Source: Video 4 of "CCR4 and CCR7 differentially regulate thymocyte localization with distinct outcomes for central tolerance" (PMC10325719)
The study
The authors ask what the chemokine receptors CCR4 and CCR7 each do in the positioning and selection of developing T cells in the mouse thymus. They use flow cytometry, chemotaxis assays and two-photon imaging of live thymic slices.

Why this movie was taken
It is part of a synchronized positive selection assay. OT-I+ Rag2−/− thymocytes (MHC-I-restricted) that developed in non-selecting B2m−/− bone marrow chimera hosts were labelled with CellTracker Red CMTPX dye (red) and laid on a positively selecting pCX-EGFP slice, which expresses EGFP ubiquitously (green). This slice was filmed 12 hr after the cells were added; a companion movie shows 1.5 hr. Single panel, maximum intensity projection through 40 µm depth, nominally every 15 s for about 15 min (printed clock runs to 0:15:33). The drawn outline and labels mark medulla and cortex, distinguished by stromal morphology and EGFP intensity. Scale bar 50 µm.

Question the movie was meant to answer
Where are the added thymocytes, in cortex or medulla, at this time after addition, and how do they move?

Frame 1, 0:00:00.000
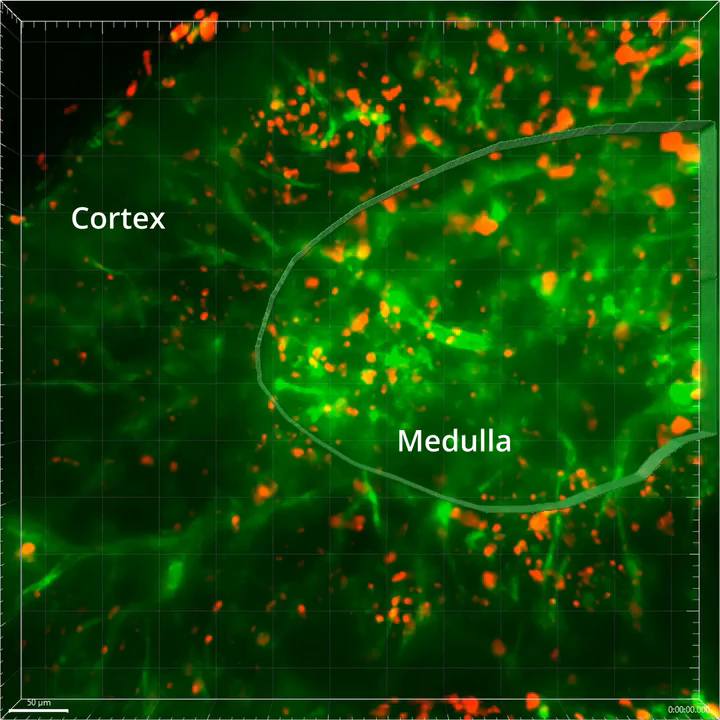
The system is a live slice of mouse thymus that is being used to follow developing T cells during positive selection. OT-I thymocytes, labelled with CMTPX dye, developed in B2m−/− hosts whose non-selecting environment largely held them before positive selection. The slice now offers them MHC-I carrying self-peptides. All its cells can express EGFP, and the brightest are probably large stromal and myeloid cells. In other work, cortical epithelial cells provide the selecting signal, and selected thymocytes then gain chemokine receptors. CCR4 appears early and responds to ligands made largely by medullary dendritic cells, while CCR7 generally rises later and responds to CCL21 from medullary epithelium. The movie asks whether 12 hours is enough for cells to reach the medulla, and how they move there.

Thymocytes already occupy both compartments. Many remain in the cortex, with dense groups just outside the corticomedullary border, while others lie within the medulla among its bright EGFP network, so medullary access seems to have begun. Where dye and EGFP coincide, the cells may be in contact, stacked in depth by the projection, or engulfed. The larger dye-filled bodies may be clumped cells or phagocytes. One frame cannot reveal direction of travel or receptor use.

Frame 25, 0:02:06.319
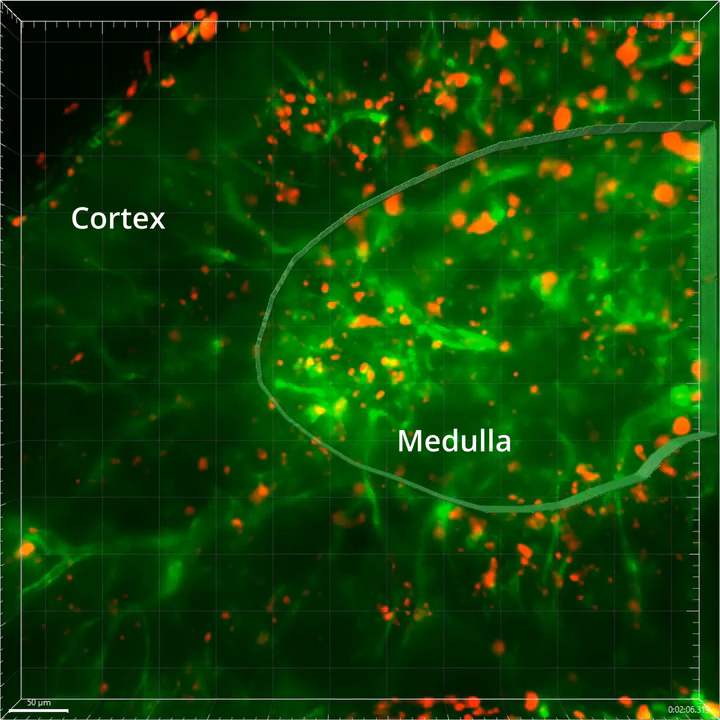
Over these two minutes the thymocytes behave as two populations. Most small, thymocyte-sized cells keep migrating: within the medullary network their arrangement is reshuffled, with a typical net displacement of about 5 µm in two minutes, and outside the border several cells that overlapped a branched EGFP cell move off it. That cortical group loses a few members but keeps its spacing. The EGFP stroma largely holds its place, so this is active crawling rather than slice drift. Short-lived overlaps suggest brief scanning of stromal or antigen-presenting cells, although cells passing at another depth would look similar.

The large dye-filled bodies, several times wider than a thymocyte, barely move in either compartment, which favours clumps or phagocytes that have engulfed labelled cells. They are not inert in outline: one in the medulla, at first patchy and touching a neighbour, rounds up and leaves a gap. One small cell also stays beside the tip of an elongated medullary EGFP structure, perhaps in a longer contact.

Both compartments remain occupied, with no clear net traffic across the border. The motion looks local and without shared direction, so it neither shows nor excludes chemokine guidance.

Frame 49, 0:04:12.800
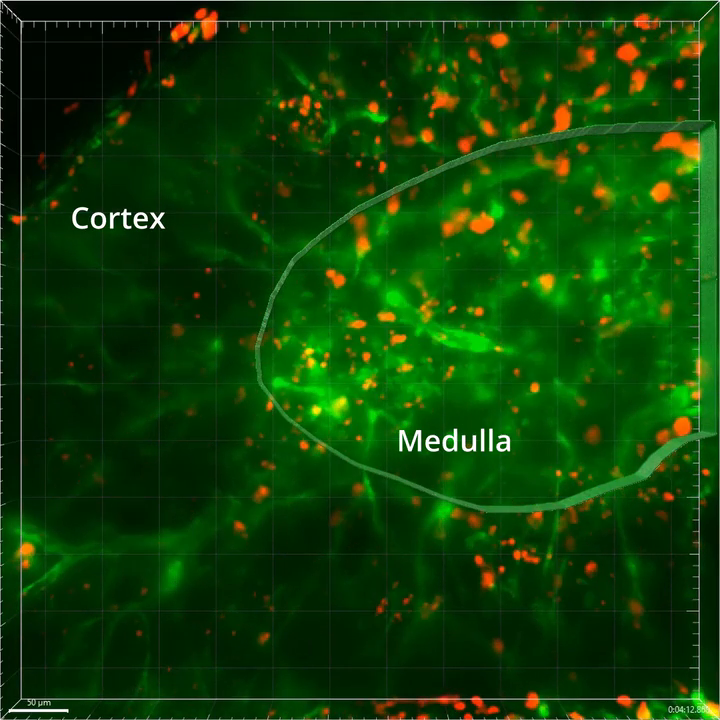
Medullary thymocytes keep crawling but stay local, as expected of cells that inspect many stromal and antigen-presenting cells in turn. Around the fixed large bodies, small cells rearrange throughout the medullary network, and two come to lie side by side just inside the border. Others linger over the near end of the elongated EGFP structure, suggesting longer contacts there, while the signal at its far tip shrinks without disappearing; that contact may be weakening, or the cell may be sinking out of view.

The large dye-filled bodies stay put, yet some change outline, including one that stretches back toward its stationary neighbour after a gap of more than a minute. Another remains overlapped with a bright EGFP cell. Both favour living phagocytes containing dye over inert clumps, without proving engulfment.

In the cortex, cells near the branched EGFP cell shuffle positions but on average stay about 10 µm apart, so they neither gather nor disperse as a group. No clear border crossing appears, and both compartments remain occupied.

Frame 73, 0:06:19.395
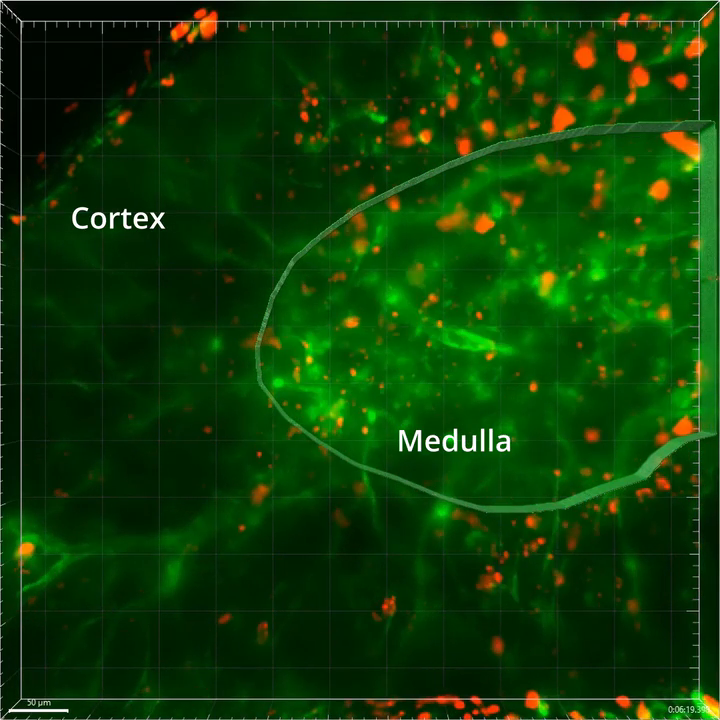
Thymocyte contacts differ in how long they last. In the medulla, the pair just inside the border closes into one body and then breaks up, and the cells lingering at the near end of the elongated EGFP structure thin out. At its far tip, however, labelled signal stays in place throughout: a cell rounds up beside the tip near 5:00 and hangs just off it by the end. This site has carried signal since the first minute, which fits a contact of several minutes, or one cell replacing another.

In the cortex below the medulla, several scattered small cells draw into one tight knot within about half a minute and stay there, perhaps converging on a shared, unseen partner cell; dye specks moving inside one phagocyte would look alike. The group near the branched EGFP cell keeps its spacing.

The large dye-filled bodies remain in place, as expected of resident phagocytes or clumps. Near 4:45 the reshaping one reaches its stationary neighbour and merges with its outline, then draws back to leave a gap. Small cells become fewer mainly in the cortex, while the medullary number changes little, so medullary exit is not indicated. A dim body straddles the border throughout, without a demonstrable crossing.

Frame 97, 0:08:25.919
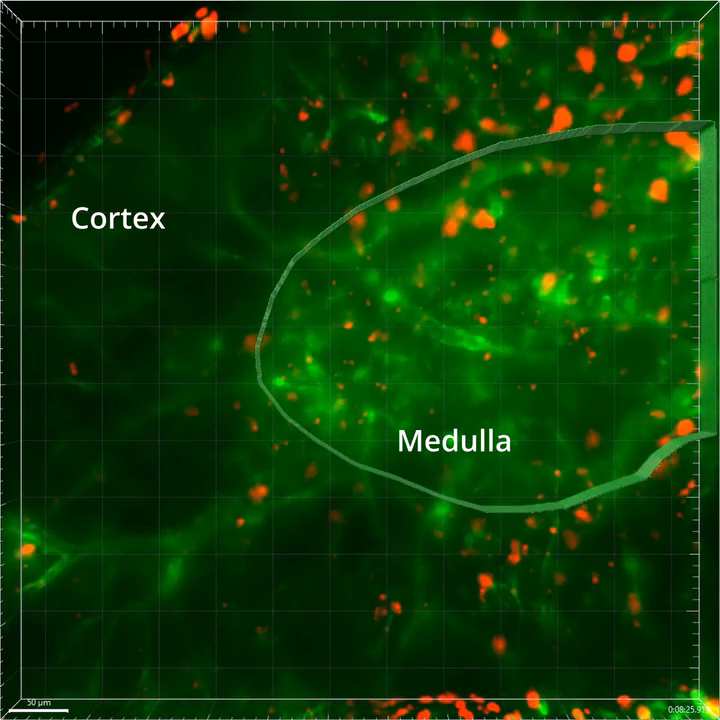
Cortical clustering proves reversible but tied to one place. The tight knot below the medulla loosens into a few separate cells that remain within some tens of micrometres of where it formed, so a shared partner or phagocyte at that site remains possible. Nearer the lower border, scattered cortical cells meanwhile draw into compact groups, and in the last half-minute two or three small cells come together in the medulla beyond the far tip of the elongated EGFP structure. This turnover in both compartments fits serial scanning, although chance crowding of motile cells could look alike. At the tip itself, the long-lived signal is lost, so that contact has ended or sunk from view.

The dim body on the border stretches outward into the cortex, then rounds up mostly on the cortical side. This probing or recoil favours a living, deformable cell, but is not a completed crossing. In the medulla, the large body beside its stationary neighbour again changes shape without leaving, as a resident phagocyte might.

Small cells become fewer in both compartments and the EGFP signal dims with them. A parallel loss does not look like traffic from one compartment to the other; depth shift, fading or cell loss are likelier.

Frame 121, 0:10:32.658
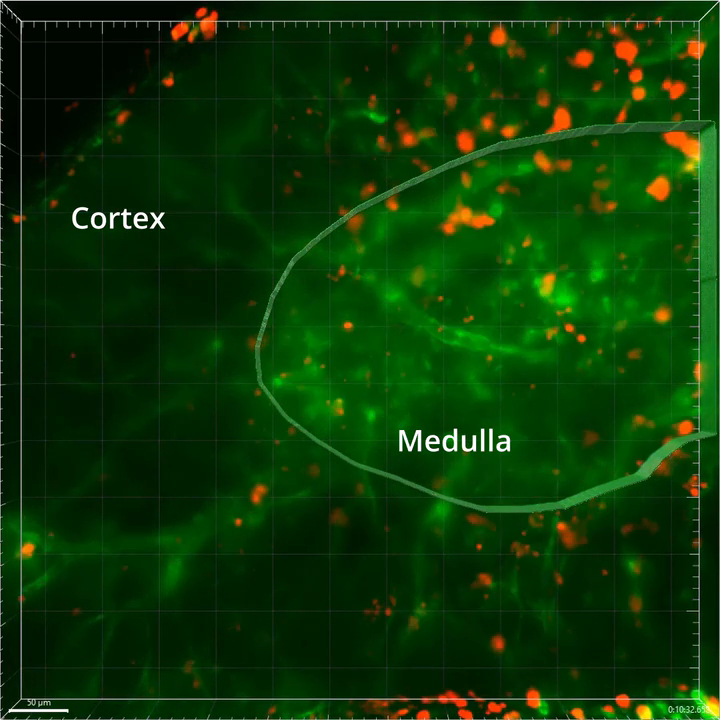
Medullary thymocytes show the shape changes of amoeboid crawling, while their net movement stays local. Beyond the far tip of the elongated EGFP structure, the small cells first close up, then at least one stretches into a thin form beside a rounder cell, and by the end they are compact and separate again. A polarized cell squeezing through the network would do this within a minute, though two cells in line could mimic it. They remain in the neighbourhood of the dye-overlapped EGFP cell, toward which the thin form reaches, consistent with local searching.

The reshaping large body bridges once more to its stationary neighbour, this time for well over a minute, forming one irregular mass. Repeated joining fits an extending phagocyte, but projected overlap leaves true contact or fusion unproven.

Visible small cells drop by about a third in the medulla, their steepest fall so far, while the cortical number changes little. Nothing shows them crossing the border, so this could be cells leaving the imaged depth, dying or fading. In the cortex, the knot site below the medulla tightens again early in the interval and then scatters in place. The dim border body fades in place, perhaps by sinking, so it still provides no evidence of crossing. Both compartments remain occupied.

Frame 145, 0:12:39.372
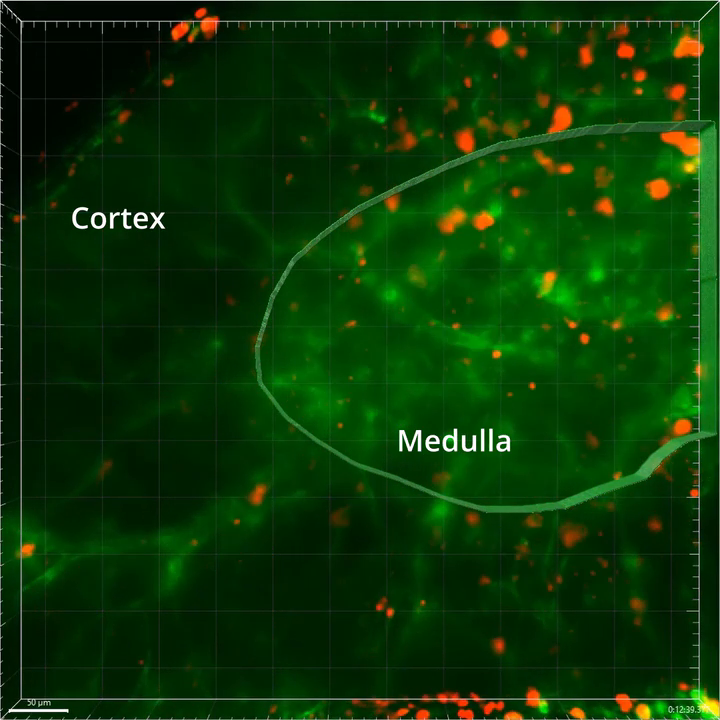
The reshaping large body in the medulla pulls back from its neighbour. Over the first minute it draws in its irregular extension, then forms a two-lobed pair with its neighbour, and by the end a gap separates two rounded bodies. The bridge was therefore a temporary extension or overlap, not stable fusion. Repeated extension and retraction without leaving fits a resident phagocyte, probably dye-laden from engulfed thymocytes, although closely packed living thymocytes remain possible. The whole field brightens briefly between about 11:36 and 12:08, so a passing depth shift may have contributed to the last joining.

Nearby, a patchy medullary body gathers into a compact one within about a minute. Just inside the upper border, an elongated cell and a smaller round neighbour join into one bent outline without crossing. Contraction and contact fit active cytoskeletal remodelling, though movement in depth could contribute.

Small thymocytes keep rearranging around the far tip of the elongated EGFP structure, still searching locally. In the lower cortex, groups thin into scattered cells. Neither compartment empties, so the movie still shows residence in both rather than net migration.

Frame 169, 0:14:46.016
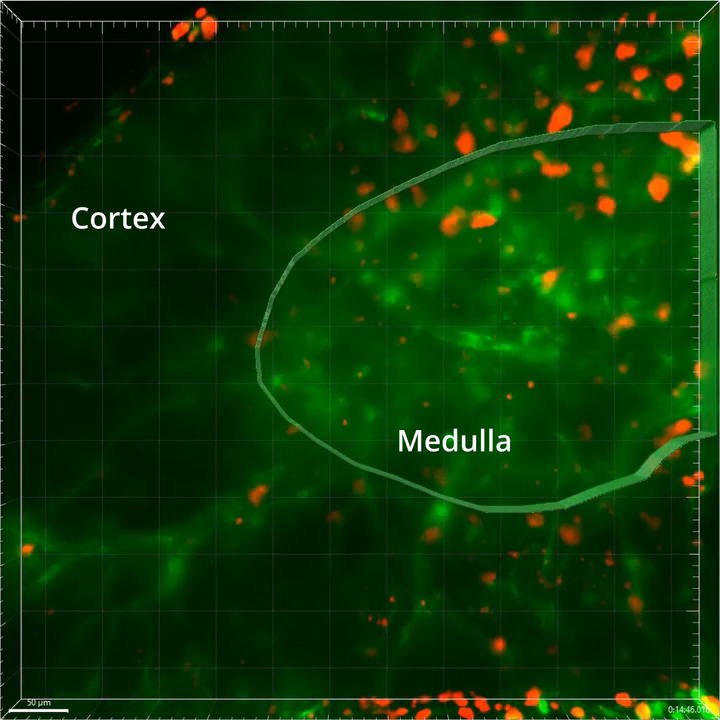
Single thymocyte contacts keep ending while larger dye-filled bodies remain and reshape. Beyond the far tip of the elongated EGFP structure, a dim speck becomes a broad body within about a minute, then stretches into an irregular form, while the small neighbouring cells fade or disperse. Faint signal had lingered at this same place for minutes, and a brighter body lay there early in the movie, so a resident body rising into view or spreading is likelier than newly gathered cells; no engulfment is resolved. The small cell at the EGFP structure's edge also shrinks from view, but that structure's texture changes too, so depth shift could contribute.

The bent outline inside the upper border shortens into a compact crescent without crossing, with a small lobe parting from it by the end. The neighbouring large bodies stay in place and apart, one flattening toward the other, and the dye-overlapped EGFP cell keeps its association, now nearly fifteen minutes old.

The dim body on the border at the medulla's blunt end brightens again, still without demonstrable passage. Twelve hours after addition, thymocytes occupy both compartments and move mainly locally; how they reached the medulla remains unseen.

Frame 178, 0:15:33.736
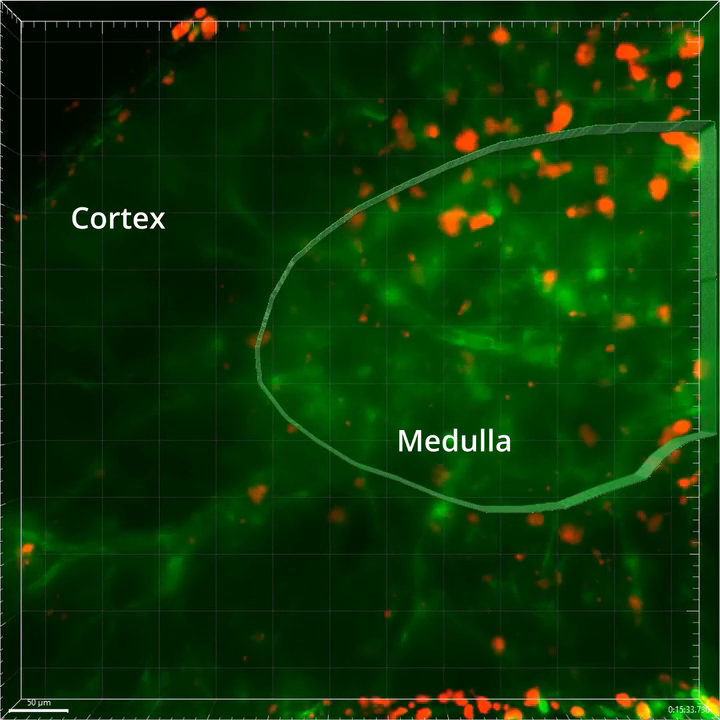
Medullary cells keep changing neighbours and shape right to the end. Beside a stationary large body near the upper border, a dim patch draws out toward that body, then becomes a small compact cell next to it within about half a minute. This could be a thymocyte arriving to make contact or rising into view. Beyond the far tip of the elongated EGFP structure, the broad body stretches into a slanted, tailed form, then shrinks and dims but stays at its site, as a resident body moving in depth would.

Only a few dim cells lie around the elongated EGFP structure. Visible small cells are now at their fewest, roughly a third of the starting number in the medulla and a quarter in the cortex. Because both compartments decline, this is not evidence of migration between them, but depth shift, fading and real cell loss cannot be separated here.

In the cortex, a small group forms just outside the upper border while cells in the lower cortex fade or scatter. The dye-overlapped EGFP cell keeps its association, and the paired large bodies close their gap again. At 12 hours, thymocytes occupy both compartments, moving locally without visible net crossing.

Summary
CMTPX-labelled OT-I thymocytes arrive unselected and meet selecting MHC-I on the EGFP slice. In other work, positively selected thymocytes then gain receptors for medullary chemokines, CCR4 before CCR7 [PMC4528182]. Here, 12 hours after addition, labelled cells already occupy both compartments at 0:00. Small, thymocyte-sized cells rearrange continually while EGFP stroma keeps its place, so they are probably crawling. Cells near the branched cortical EGFP cell move on and off it while their number dwindles. A cortical knot below the medulla forms near 5:15, loosens by 8:25, and tightens and scatters again at the same site. Larger dye-filled bodies stay put but reshape: two medullary ones join and part repeatedly, for example joined near 4:45, apart near 6:00 to 6:50, joined around 10:32 and apart by 12:39, suggesting phagocytes or clumps.

Visible small cells decline throughout without recovery, to about a third of the starting number in the medulla and a quarter in the cortex. EGFP dims by about a quarter, so fading or depth shift may explain part of this; real loss or departure remains possible.

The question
The movie answers the location part clearly in one sense: labelled cells are in both cortex and medulla, best seen at 0:00 and 4:12, when many small cells lie within the medullary network. At the start their projected density is similar in the two, about 13 and 11 small cells per 10,000 µm². Large bodies dominate later and may not be single live thymocytes.

Movement is answered partly. Small cells shift by a median of about 5 µm in two minutes in the medulla and 4 µm in the cortex, against about 1 µm for fixed cells at the slice edge; faster cells may be missed in these crowded projections. I saw no strong shared direction or demonstrable border crossing. Entry preceded filming. The 1.5-hour companion, from another slice, shows a sparser medulla with much dye still at the slice edge, which fits later entry. Receptor use is untested.

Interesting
1. Large dye-filled bodies are concentrated in the medulla and in the cortex beside its upper border, with few in the distant cortex. They persist and reshape, and one medullary EGFP cell keeps its dye overlap throughout. They could be phagocytes clearing dying thymocytes; in thymic slices undergoing negative selection, macrophages engulf thymocytes as they die [PMC3660248]. Moderately sure they are distinct from crawling cells, less sure of engulfment. Test: MerTK or CD11c staining, cleaved caspase-3 and high-resolution 3D imaging.

2. One cortical group below the medulla tightens and scatters repeatedly but stays at one site for most of the movie. Thymocytes could be sampling a shared antigen-presenting cell, or specks could be moving within a phagocyte. Low confidence. Test: a dendritic-cell reporter, calcium imaging, and tracks compared with randomized positions.

3. Small cells dwindle in both compartments while many large bodies persist. The 12-hour OT-II companion shows a similar decline with strong EGFP dimming, whereas the 1.5-hour OT-I companion shows neither a decline nor strong dimming. This could mean movement out of the imaged depth, death or fading of dim cells. The decline is clear, its cause uncertain. Test: deeper stacks, drift correction, a viability dye and a bleaching control.

